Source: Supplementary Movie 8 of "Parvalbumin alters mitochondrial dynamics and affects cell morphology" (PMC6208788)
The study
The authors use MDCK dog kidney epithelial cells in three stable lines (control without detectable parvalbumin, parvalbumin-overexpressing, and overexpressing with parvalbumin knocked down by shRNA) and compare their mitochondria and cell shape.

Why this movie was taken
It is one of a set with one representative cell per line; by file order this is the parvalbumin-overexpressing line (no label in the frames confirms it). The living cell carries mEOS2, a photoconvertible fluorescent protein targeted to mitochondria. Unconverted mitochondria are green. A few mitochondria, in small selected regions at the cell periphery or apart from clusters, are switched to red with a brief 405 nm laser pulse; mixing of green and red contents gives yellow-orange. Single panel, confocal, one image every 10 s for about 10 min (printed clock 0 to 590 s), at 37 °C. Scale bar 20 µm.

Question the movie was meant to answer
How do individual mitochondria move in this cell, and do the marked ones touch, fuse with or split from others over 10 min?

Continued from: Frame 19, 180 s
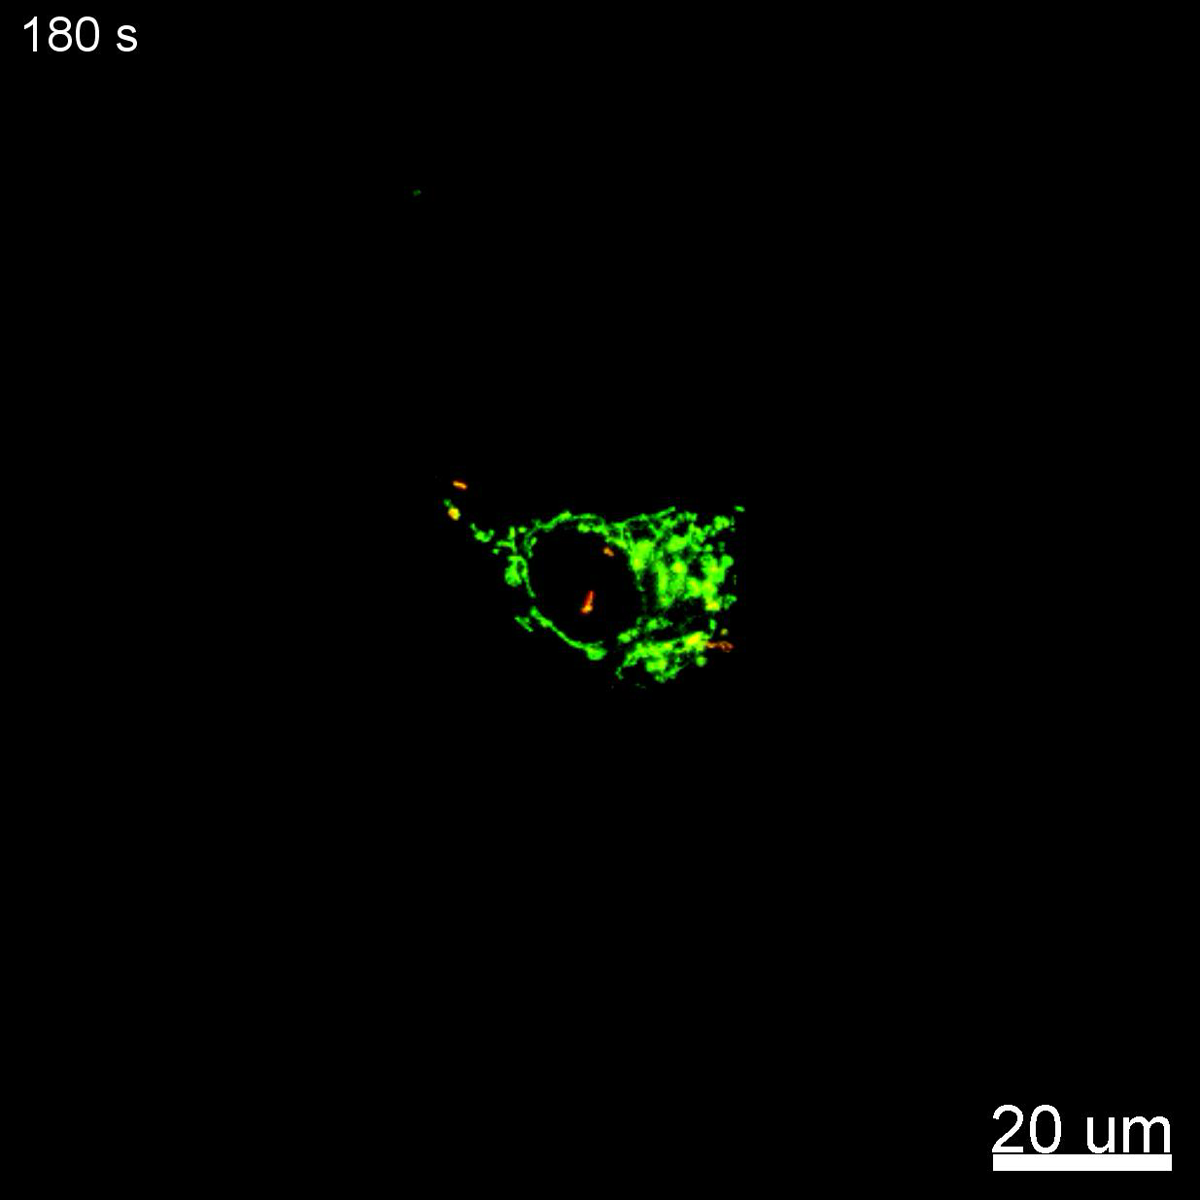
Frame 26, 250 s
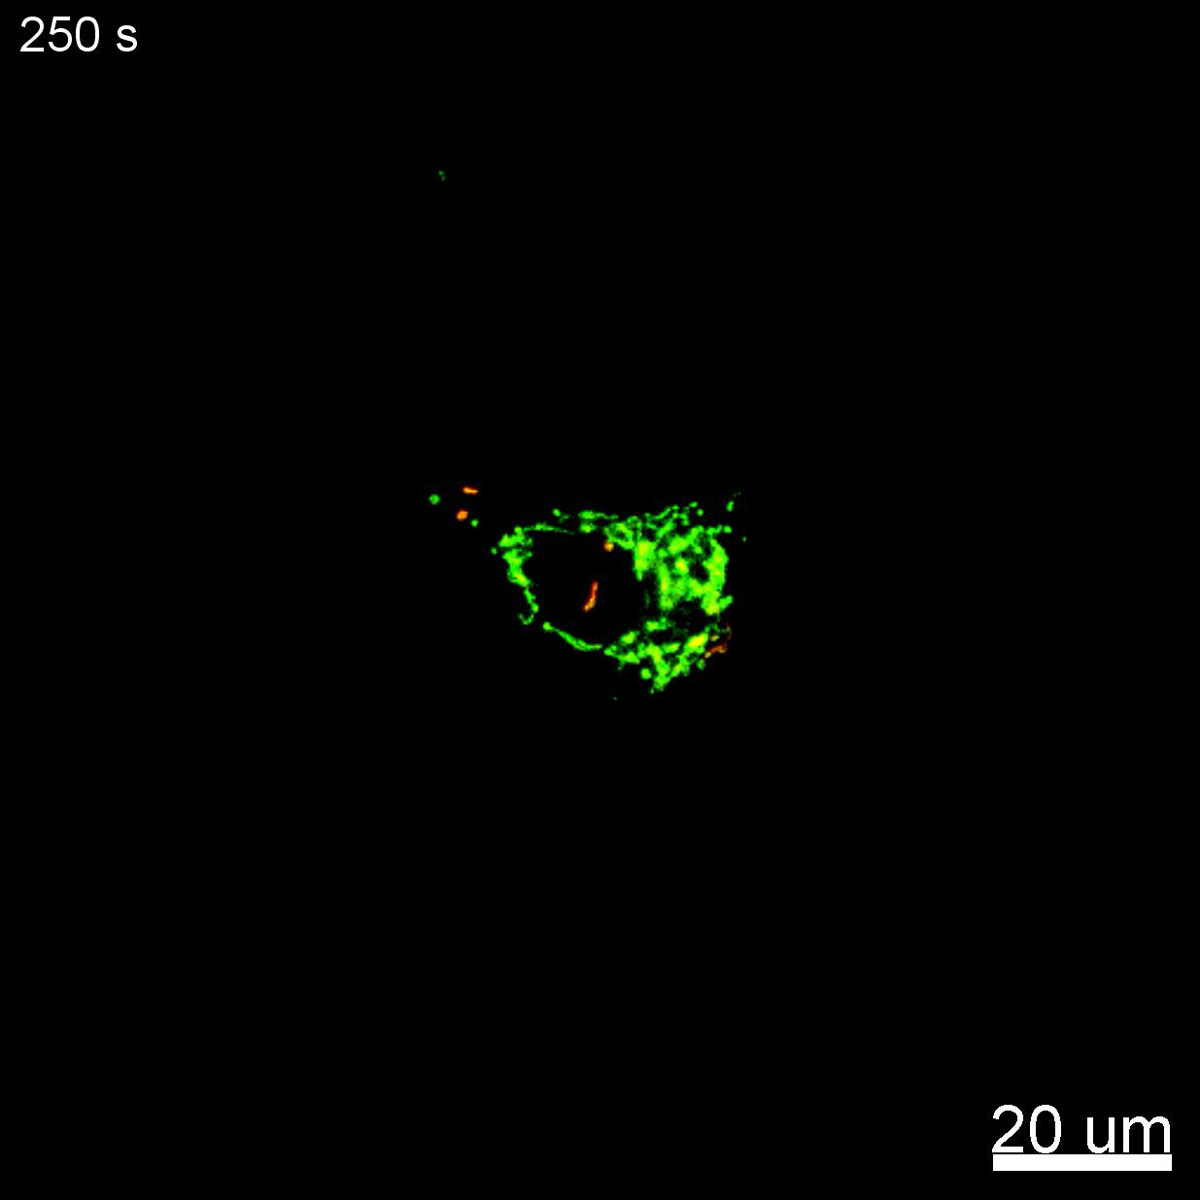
The inner mitochondrion of the marked pair most likely never exchanged much content. By 190 s the unmarked fragment has slid off it, and its converted mEOS2 signal is back; since photoconversion is irreversible and mixed matrices would stay mixed, the shift I favoured as content exchange was probably overlap, although a very small transfer could go undetected. The fragment, first a curved thread, becomes a compact spot by 200 s and ends about 3.4 µm away. Rounding or tilting end-on could explain that. The cluster meanwhile draws back from the pair, and by 250 s another small unmarked mitochondrion lies beside the inner one, origin unclear.

The ring's swollen lower end meets the dense cluster again by about 240 s, weakening the case for lasting fission there, while a gap opens higher up. The nuclear rod lengthens to about 3.7 µm, its starting length, and stays converted.

The marked group beside the dense cluster stretches over a round unmarked mitochondrion, which takes on mixed signal at 230–240 s and loses it by 250 s as the strand moves off. That reversal again means overlap. The nuclear rod's small neighbour reaches the dense network without clear spread, so proximity alone has produced no detectable fusion.

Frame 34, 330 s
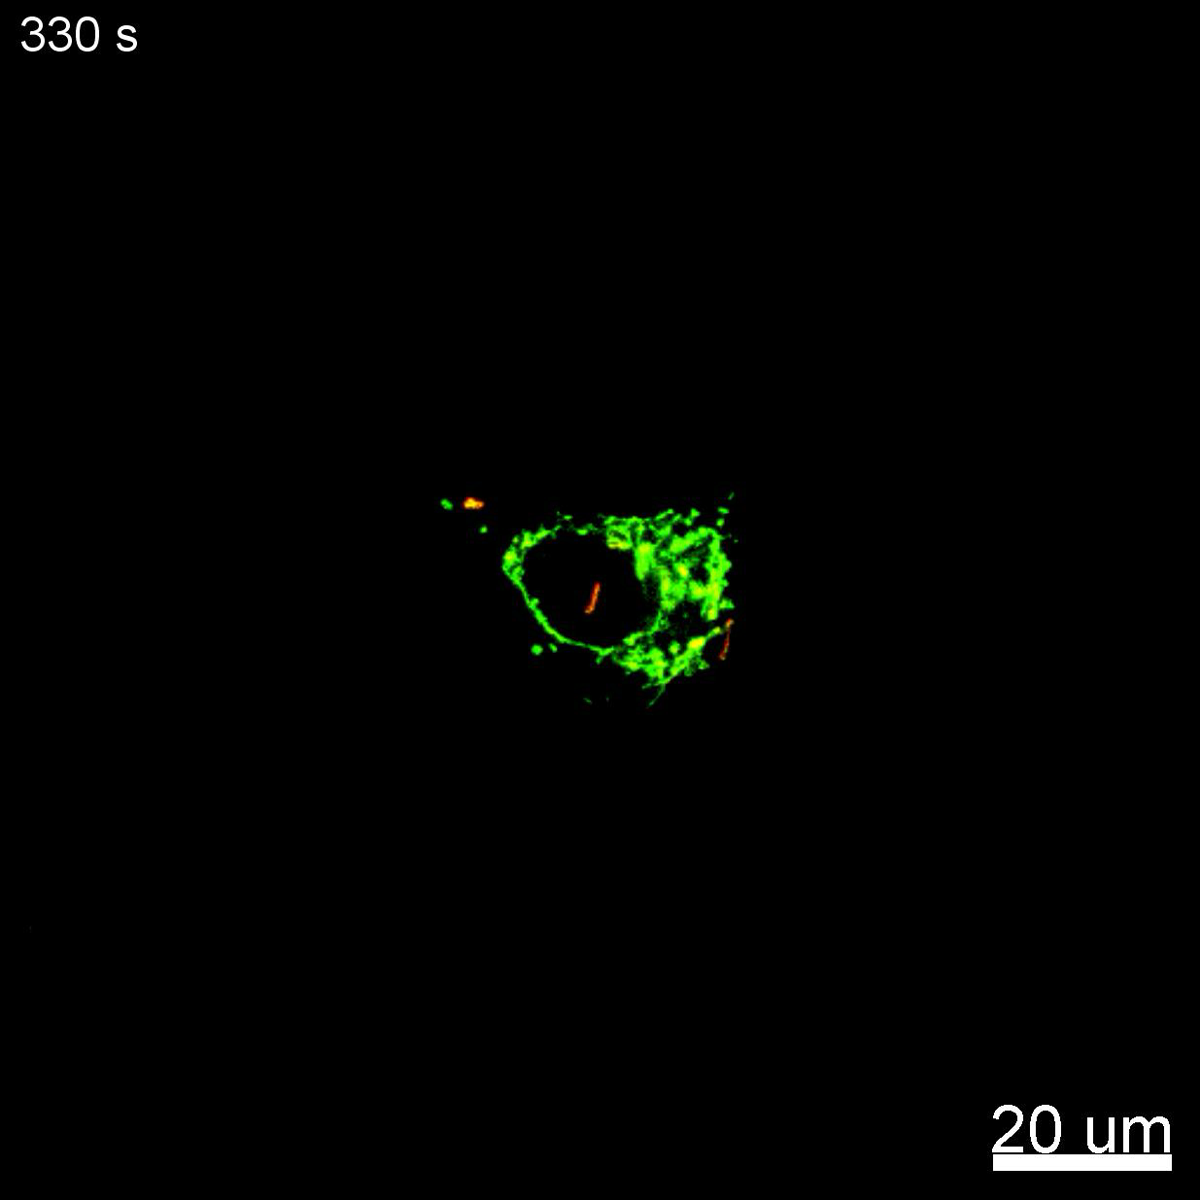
The marked pair has come together: its two mitochondria, almost 3 µm apart at 250 s, meet by about 280 s, shift around one another while still visible as two bodies at 320 s, and form one compact body at 330 s. Independent transport could bring them together, but both already carry converted mEOS2, so mixing cannot distinguish fusion from close packing. The adjacent unmarked mitochondrion stays separate.

A better candidate for fusion is the nuclear rod's small neighbour. Its converted spot broadens from about 300 s, and between 320 and 330 s it is replaced by a mixed-signal, loop-like patch in the dense network. No mostly converted spot is left there, yet the total converted signal at the site hardly changes, as expected if matrices joined and the converted protein spread and was diluted. Overlap, which misled me earlier, remains possible; persistent mixing after movement would favour fusion.

The ring closes along the nuclear edge by 320 s, while two unmarked pieces lie just outside it; fission or refocusing could account for them. The rod remains converted, and the marked group straightens into a thin strand beside the cluster without clear spread.

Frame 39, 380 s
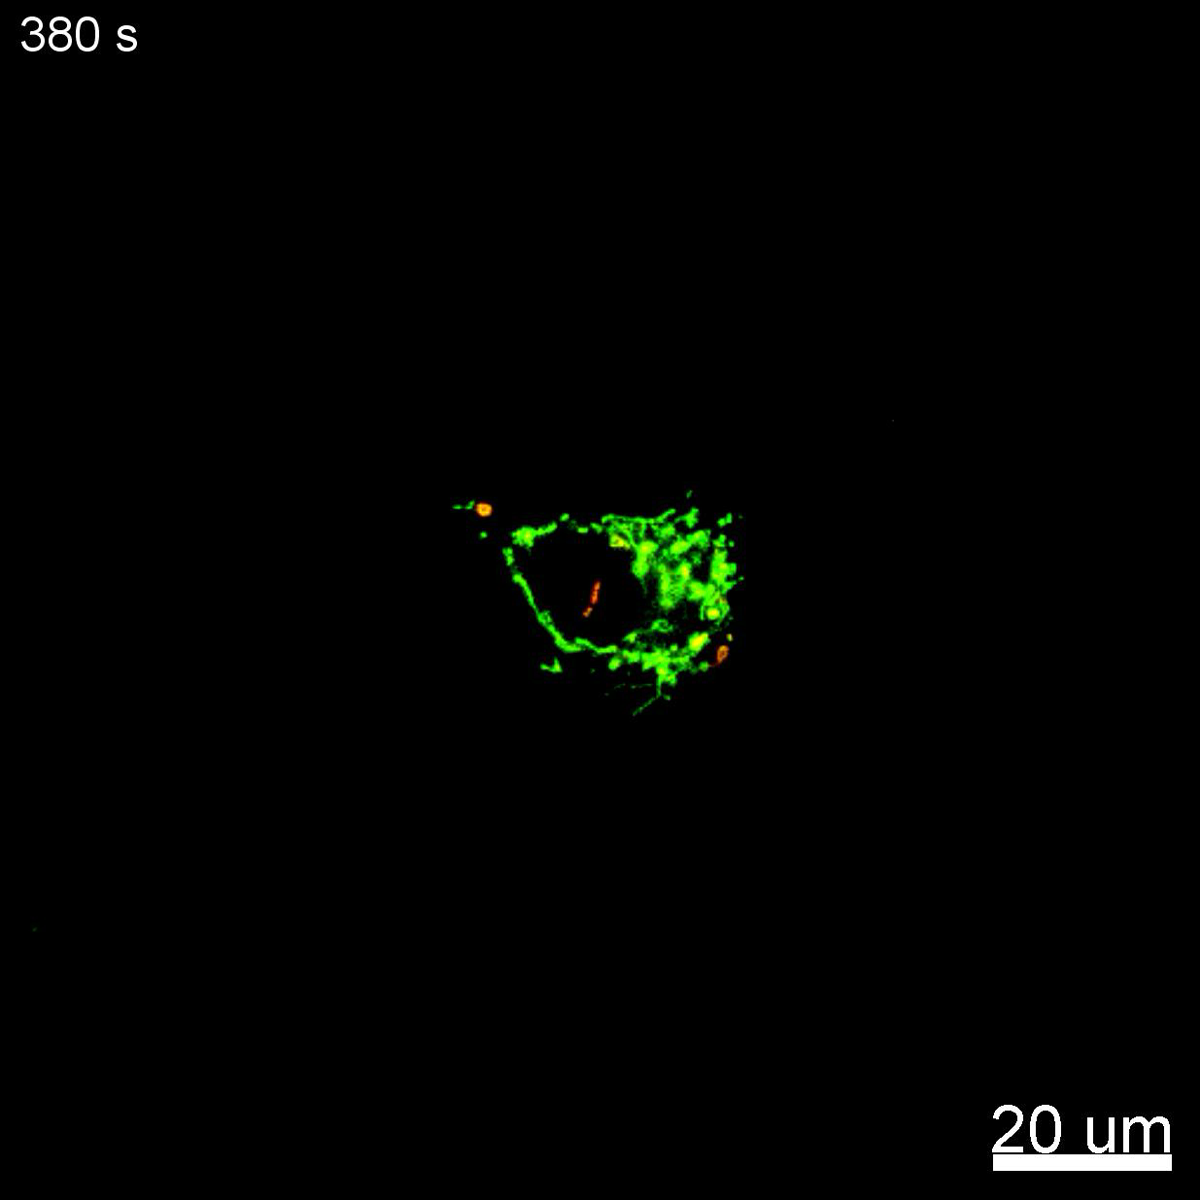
The marked lone pair now behaves as one organelle: it stretches and bends at 340 s, still shows two lobes at 360 s, then rounds by 370–380 s into a ring-like body just under 2 µm across. Moving and reshaping together makes fusion more plausible than at 330 s, though two tightly wrapped mitochondria could look the same. The neighbouring unmarked mitochondrion thins and reaches this body without visible exchange.

The marked strand beside the dense cluster also shortens and rounds into a loop. The small mixed-signal spot at its upper end, separate by 380 s, is probably the compact mitochondrion that was partly converted at the edge of the box, so it is no evidence of division or mixing now. Over the nucleus, the rod lengthens, becomes beaded and by 380 s shows a gap setting off its lower end, a candidate Drp1-driven fission, although tilting has misled us here before.

The mixed patch in the upper network persists without the converted spot re-emerging, which favours fusion, but it has hardly moved. Below the ring, unmarked pieces form a bent thread that touches the ring at 360 s, then parts from it by 370 s, so any connection was brief.

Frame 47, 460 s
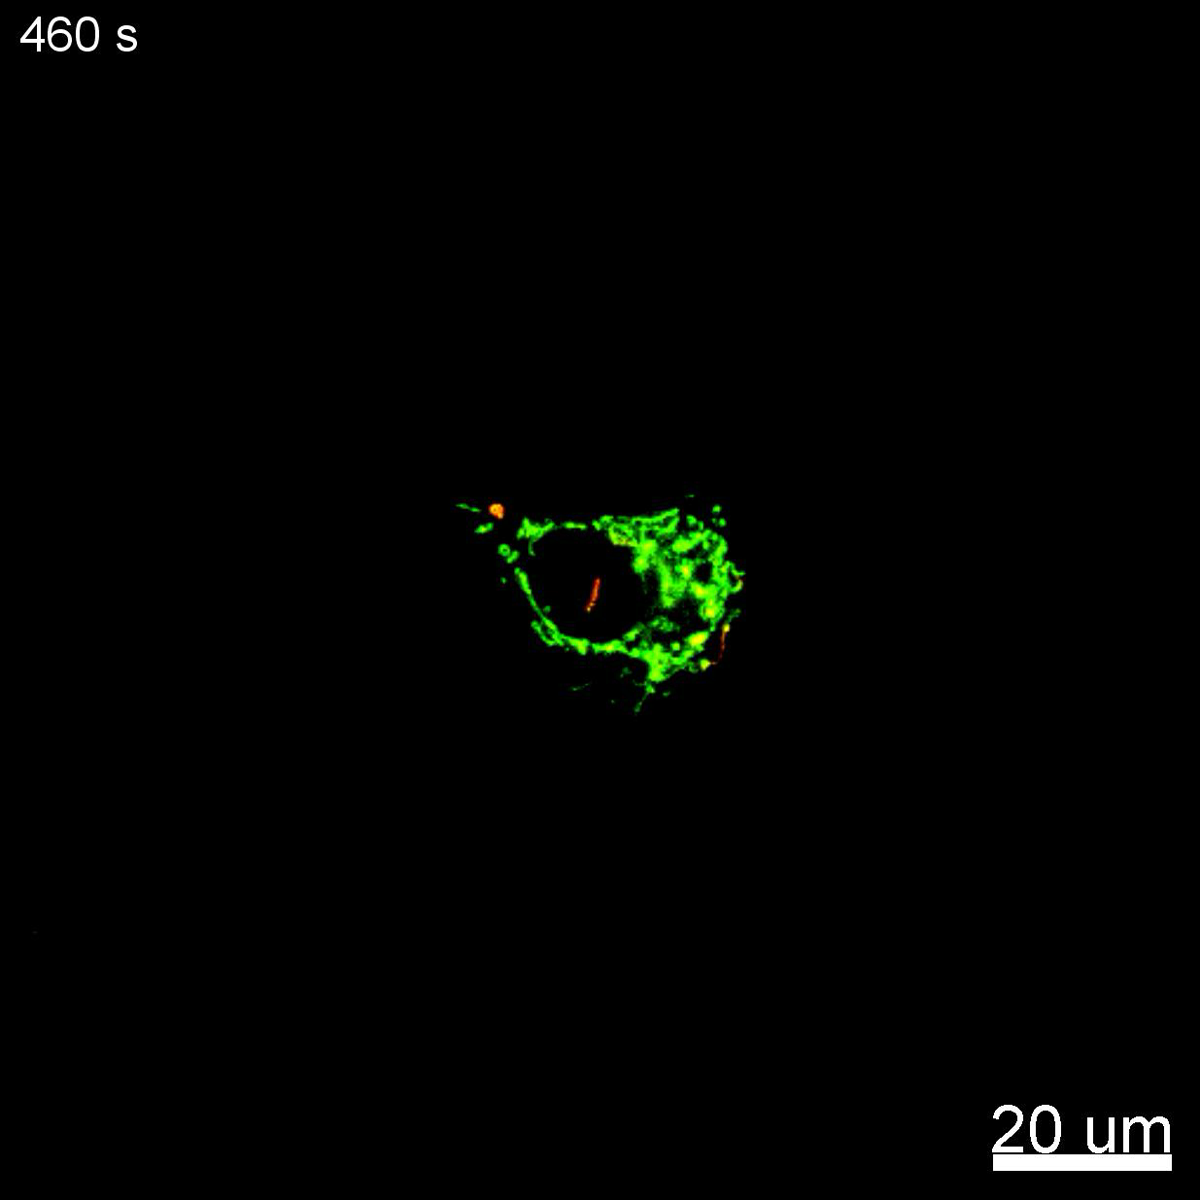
The marked group beside the dense cluster has opened from a loop into a thin tubule about 4 µm long by 450 s, and this is now another candidate for fusion. Motors pulling on one or both ends could stretch it. Its upper end meets the compact spot partly converted by the pulse, which therefore tells nothing. Its lower end meets the round unmarked mitochondrion, which gains mixed signal from about 400 s and mostly keeps it, while the tubule's middle stays mostly converted. Limited exchange could produce this, but a continuous matrix should even out within seconds, so overlap or tethering remains plausible.

The marked lone pair stays one body, stretching briefly at 400 s and moving about 1.6 µm inward, mostly after 420 s. Its earlier unmarked neighbour separates without visible exchange. Another, from the network side, reaches it by 430 s and overlaps it at 440 s, when the body's signal shifts slightly toward unconverted mEOS2 and recovers by 450 s, so neither contact was detectable fusion.

Over the nucleus, the gap in the rod largely closes by 460 s, so the fission I proposed was more likely uneven thickness or tilting. The upper mixed patch persists but weakens. The ring facing the pair now appears as separate pieces, one of them doughnut-like, through fission or movement out of focus.

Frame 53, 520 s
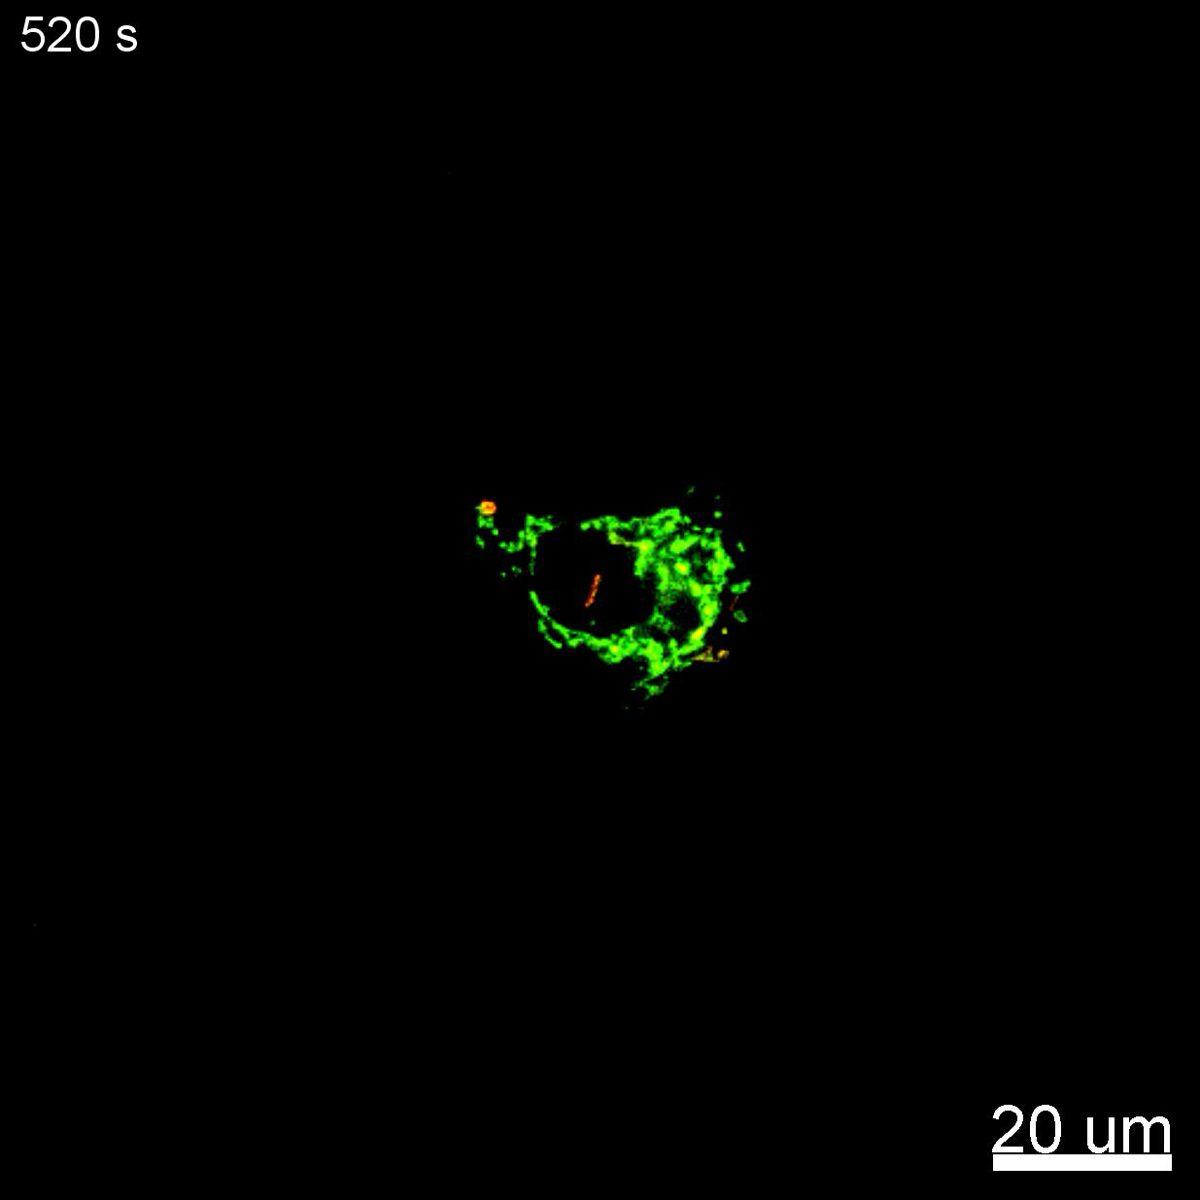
The marked group beside the dense cluster now gives a strong case for fusion. At 480 s the group is a tubule ending in a mixed-signal loop; by 490 s mixed mEOS2 extends along a strand reaching the dense cluster, and the mixture persists through 520 s while the strand reshapes into a small branched patch. The group's converted share falls from about 0.65 near 390 s to about 0.52, and its most strongly converted parts disappear, while the nuclear rod stays near 0.70, so bleaching or a display change does not explain it. Lasting mixture along a moving organelle fits joined matrices better than the brief overlaps that misled me before, though one optical plane cannot exclude close wrapping.

A faint, mostly converted strand shows beside the upper part of the cluster from 490 to 520 s. It already lies about 4 µm from the tubule when it appears, so it is more likely another converted piece coming into view than a fragment just split off.

The mixed patch in the upper network also reshapes into a thin tubule without losing its mixture, strengthening fusion there.

The lone marked body moves about 1 µm toward the network, then back outward after 490 s. Unmarked mitochondria press against it, and its mixed signal at 490 s largely reverses by 520 s, indicating overlap with little exchange. The nuclear rod remains continuous and converted.

